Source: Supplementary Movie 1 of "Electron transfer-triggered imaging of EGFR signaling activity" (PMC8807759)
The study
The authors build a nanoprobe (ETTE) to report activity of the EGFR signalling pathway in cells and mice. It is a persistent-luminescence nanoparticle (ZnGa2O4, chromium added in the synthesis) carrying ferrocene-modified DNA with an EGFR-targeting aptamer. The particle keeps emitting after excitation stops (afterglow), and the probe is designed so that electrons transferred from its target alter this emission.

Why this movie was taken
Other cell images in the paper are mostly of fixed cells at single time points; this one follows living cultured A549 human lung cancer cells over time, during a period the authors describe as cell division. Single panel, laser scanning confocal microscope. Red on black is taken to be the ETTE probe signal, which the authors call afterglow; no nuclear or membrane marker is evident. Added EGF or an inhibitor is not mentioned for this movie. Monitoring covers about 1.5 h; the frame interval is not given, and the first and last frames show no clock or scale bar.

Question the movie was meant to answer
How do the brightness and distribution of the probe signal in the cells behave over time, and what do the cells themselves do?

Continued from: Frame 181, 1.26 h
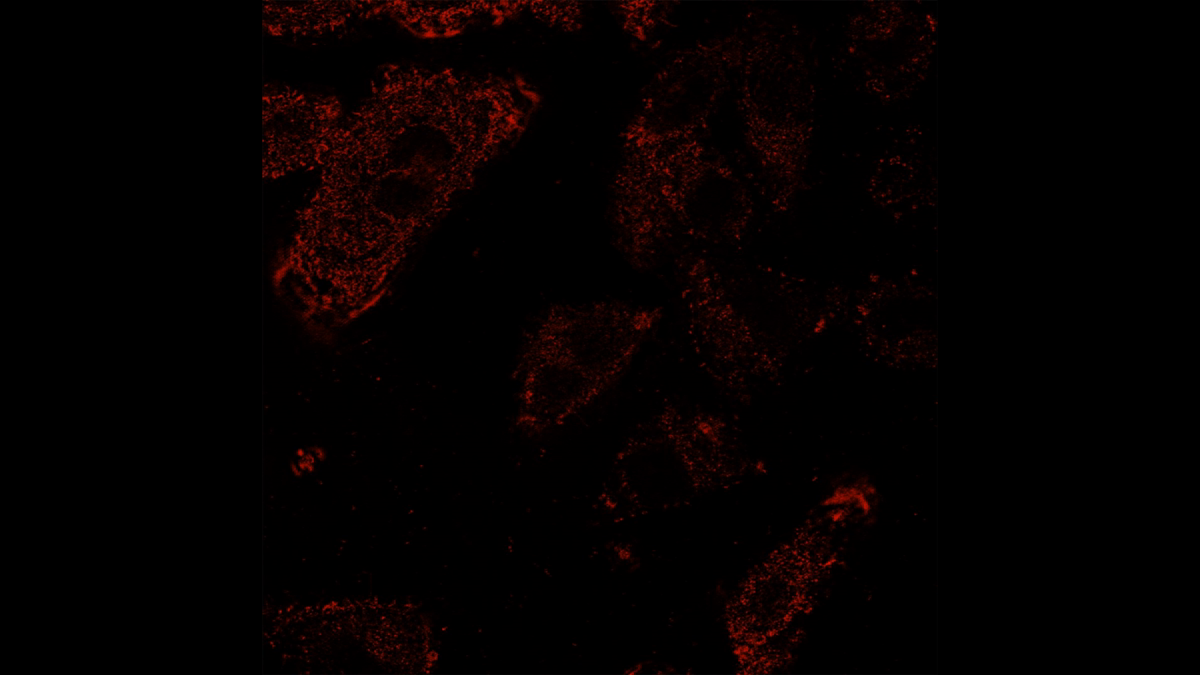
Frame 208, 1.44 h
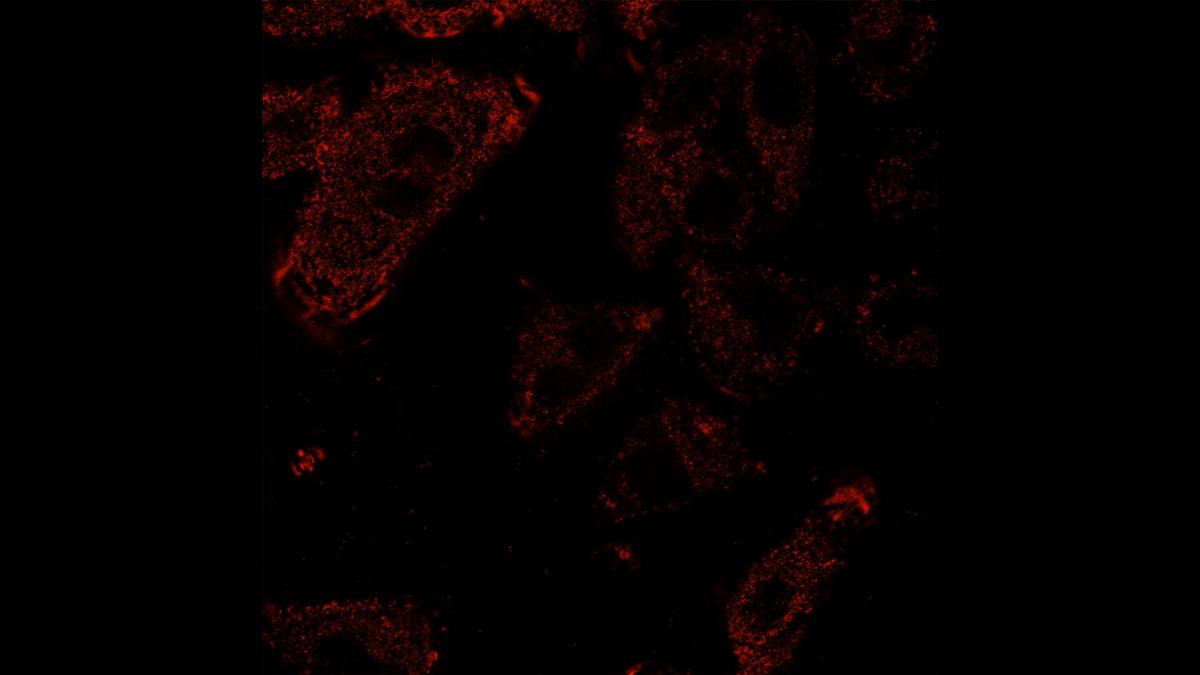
Cells across the field now show nuclei ringed by probe, and they remain interphase-like, with no rounding or furrow. The slender upper cell's emptied upper half is now a sharply bounded, probe-free oval, so its earlier loss of probe there was probably its nucleus entering the section, not vesicle clearance or falling EGFR signalling. The lower oval cell's nucleus gains a complete rim, and the cell below the pair regains puncta on its far flank.

Total probe signal reaches about 1.8 times its starting level by 1.28 h and is still there at 1.44 h. Much of the gain lies outside the outlines the cells had at the start, where more than 40% of the probe now sits against 13% then, so the section is catching wider cytoplasm or the cells have spread. The large cell and those at the upper edge have also brightened within their old outlines, which could be more probe in the plane or a stronger response to EGFR activity.

The large cell keeps its two ovals and the probe patch between them, still favouring a binucleate or lobed nucleus. A probe-free slit lies behind the arc at its upper tip, probably a fold lifting from the cytoplasm. Short streaks also appear beside the central spindle-shaped cell, below the cell under the pair and near the upper-edge cells, perhaps ruffle or filopodial tips where probe-bearing membrane gathers.

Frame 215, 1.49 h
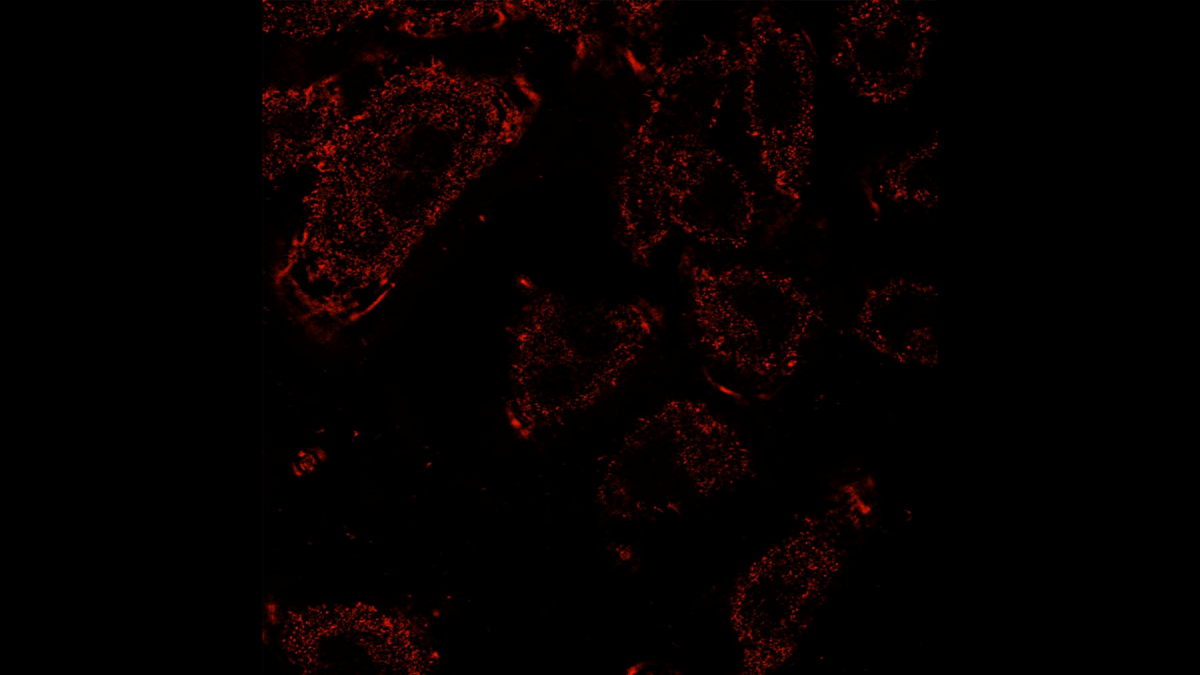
The cells end this interval still spread and interphase-like, with their probe resolved into discrete puncta ringing the nuclei. A new image fades in steadily, and puncta separate and contours sharpen in nearly all cells together as it takes over, so this sharpening is not vesicles pulling apart.

In the large cell, the probe patch between the two ovals disappears and the signal across the dividing strip falls to about half. This weakens my suggestion of vesicles pooled near the centrosome, and makes the binucleate reading less secure; a lobed nucleus cut at changing height fits as well. At its upper tip, curved bands split apart by probe-free slits, resembling the folds at the far margin.

The bottom spindle-shaped cell's hooked fold loses over a third of its signal, while a thin arc brightens just outside the cell below the pair. These may be ruffles collapsing or edges pulling in.

No cell visibly divides. Total probe signal holds at roughly 1.8 to 1.9 times the starting level, but cells trade places: the large and bottom spindle-shaped cells dim, while the cell below the pair, the slender cell and the rimmed cell brighten. Such opposite changes point to a shifted or tilted section on top of any real change in EGFR activity.

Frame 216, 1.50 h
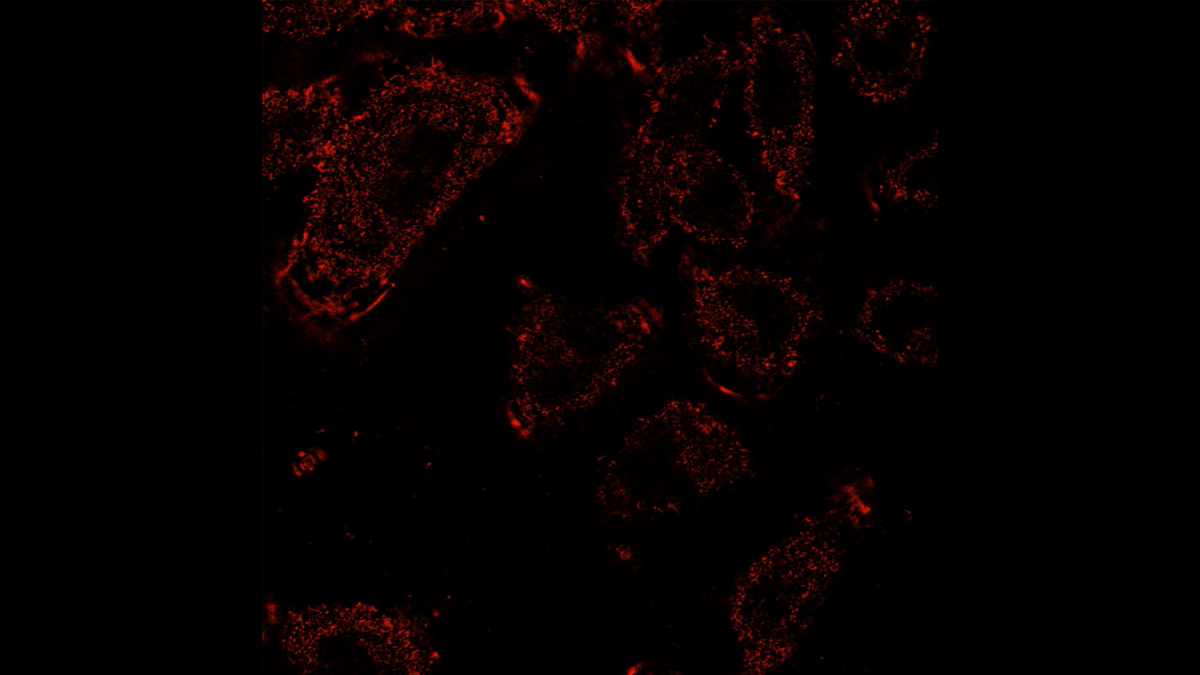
The cells do not visibly change in this last step. Individual puncta, the probe-free nuclei, the large cell's folded tips and the thin arc outside the cell below the pair all keep their place and brightness. In living cells, endosomes usually shift noticeably within half a minute, so puncta this fixed mean a held image rather than halted vesicle traffic or a pause in EGFR signalling.

The movie therefore ends with A549 cells that have kept the probe in their cytoplasm and at their margins for about 1.5 h, largely excluded it from their nuclei, and remodelled their edges without any visible rounding, furrow or separation into daughters. In other A549 cultures, mitotic entry to anaphase takes about 30 minutes (PMC3180452), so the eight images, roughly 12 minutes apart, should have caught a dividing cell. The authors describe this period as cell division, but these frames do not show one.

The signal itself ends about 1.9 times higher than it began, in the direction the authors report. Cell area in the section grows by about 1.6 times, while signal within the original outlines rises only about 14%, so wider sectioned cytoplasm accounts for much of the gain. Whether EGFR activity rose would need a second channel reporting probe amount.

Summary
A549 cells carry EGFR at the plasma membrane. The aptamer should bring the probe to it, and endocytosis can carry both inward, so signal reflects probe amount and location as well as electron transfer. At 0.00 h the cells already hold cytoplasmic puncta, probably endosomes or lysosomes, around largely probe-free nuclei. The large cell's far margin gathers probe into a bright knob by 0.60 h, a curved rim by 1.04 h and layered bands by 1.26–1.50 h, probably through actin-driven ruffling and folding.

From 0.85 h more nuclei and wider cytoplasm appear in several cells, best explained by a shifted optical section. Two probe-free ovals appear in the large cell between 1.20 and 1.28 h, within the length of the earlier single oval, and their divide fades by about half by 1.49 h. The bottom spindle-shaped cell's faint streak beyond its upper end becomes a bright hooked patch by 1.28 h, smaller by 1.50 h. The cells remain spread, and none visibly rounds up and divides.

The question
The movie answers this partly. It consists of eight held images, roughly 12 minutes apart and joined by cross-fades, so vesicle motion cannot be followed and the repeated fading and sharpening of puncta is not biology. Probe remains in the cells for 1.5 h, mostly as cytoplasmic puncta. Total signal is level to 0.36 h, about 20% above the start at 0.65–0.81 h, about 8% above it at 0.90–1.20 h, and about 1.8–1.9 times the start from 1.28 h to the end. This is a net rise, as the authors report, but stepwise rather than steady.

Much of it comes from cells covering about 1.6 times more area: signal inside their original outlines ends only about 14% higher, although the large cell and those at the upper edge brighten there by about 40%. Cells also change in opposite directions between images, such as the lower oval cell dimming and the slender upper cell brightening at 0.90 h. A shifted or tilted section, spreading, probe uptake and a stronger response to EGFR activity could all contribute. The frames show no furrow or daughter separation, so they do not tie the rise to division. Separating these causes needs z-stacks, a probe-amount reference and an EGFR inhibitor control.

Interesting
The large cell's two probe-free ovals (clearest at 1.28–1.41 h) could mean a binucleate cell after failed cytokinesis, or a lobed nucleus with cytoplasm in its cleft. My confidence is low to moderate; a DNA dye with z-stacks would distinguish them.

Probe repeatedly collects in curved bands at the large cell's far margin (0.60, 1.04, 1.26 and 1.50 h), beside probe-free gaps. Ruffles might concentrate receptor-bound probe and take it up by macropinocytosis, as EGF-stimulated A431 cells do with other cargo (PMC4453128). I am fairly confident of marginal accumulation, but not of uptake. Membrane, actin and dextran markers, a macropinocytosis inhibitor and a non-binding aptamer would test this.

The lower oval cell holds 1.6 to 2.3 times more probe on one flank than the other from 0.90 to 1.50 h, having been nearly even before. Endosomes may be polarised toward the centrosome and Golgi, or the nucleus may simply occupy the other flank. The asymmetry is clear, its cause uncertain. Z-stacks with Rab11, lysosome and centrosome markers, then microtubule depolymerisation, would separate these.

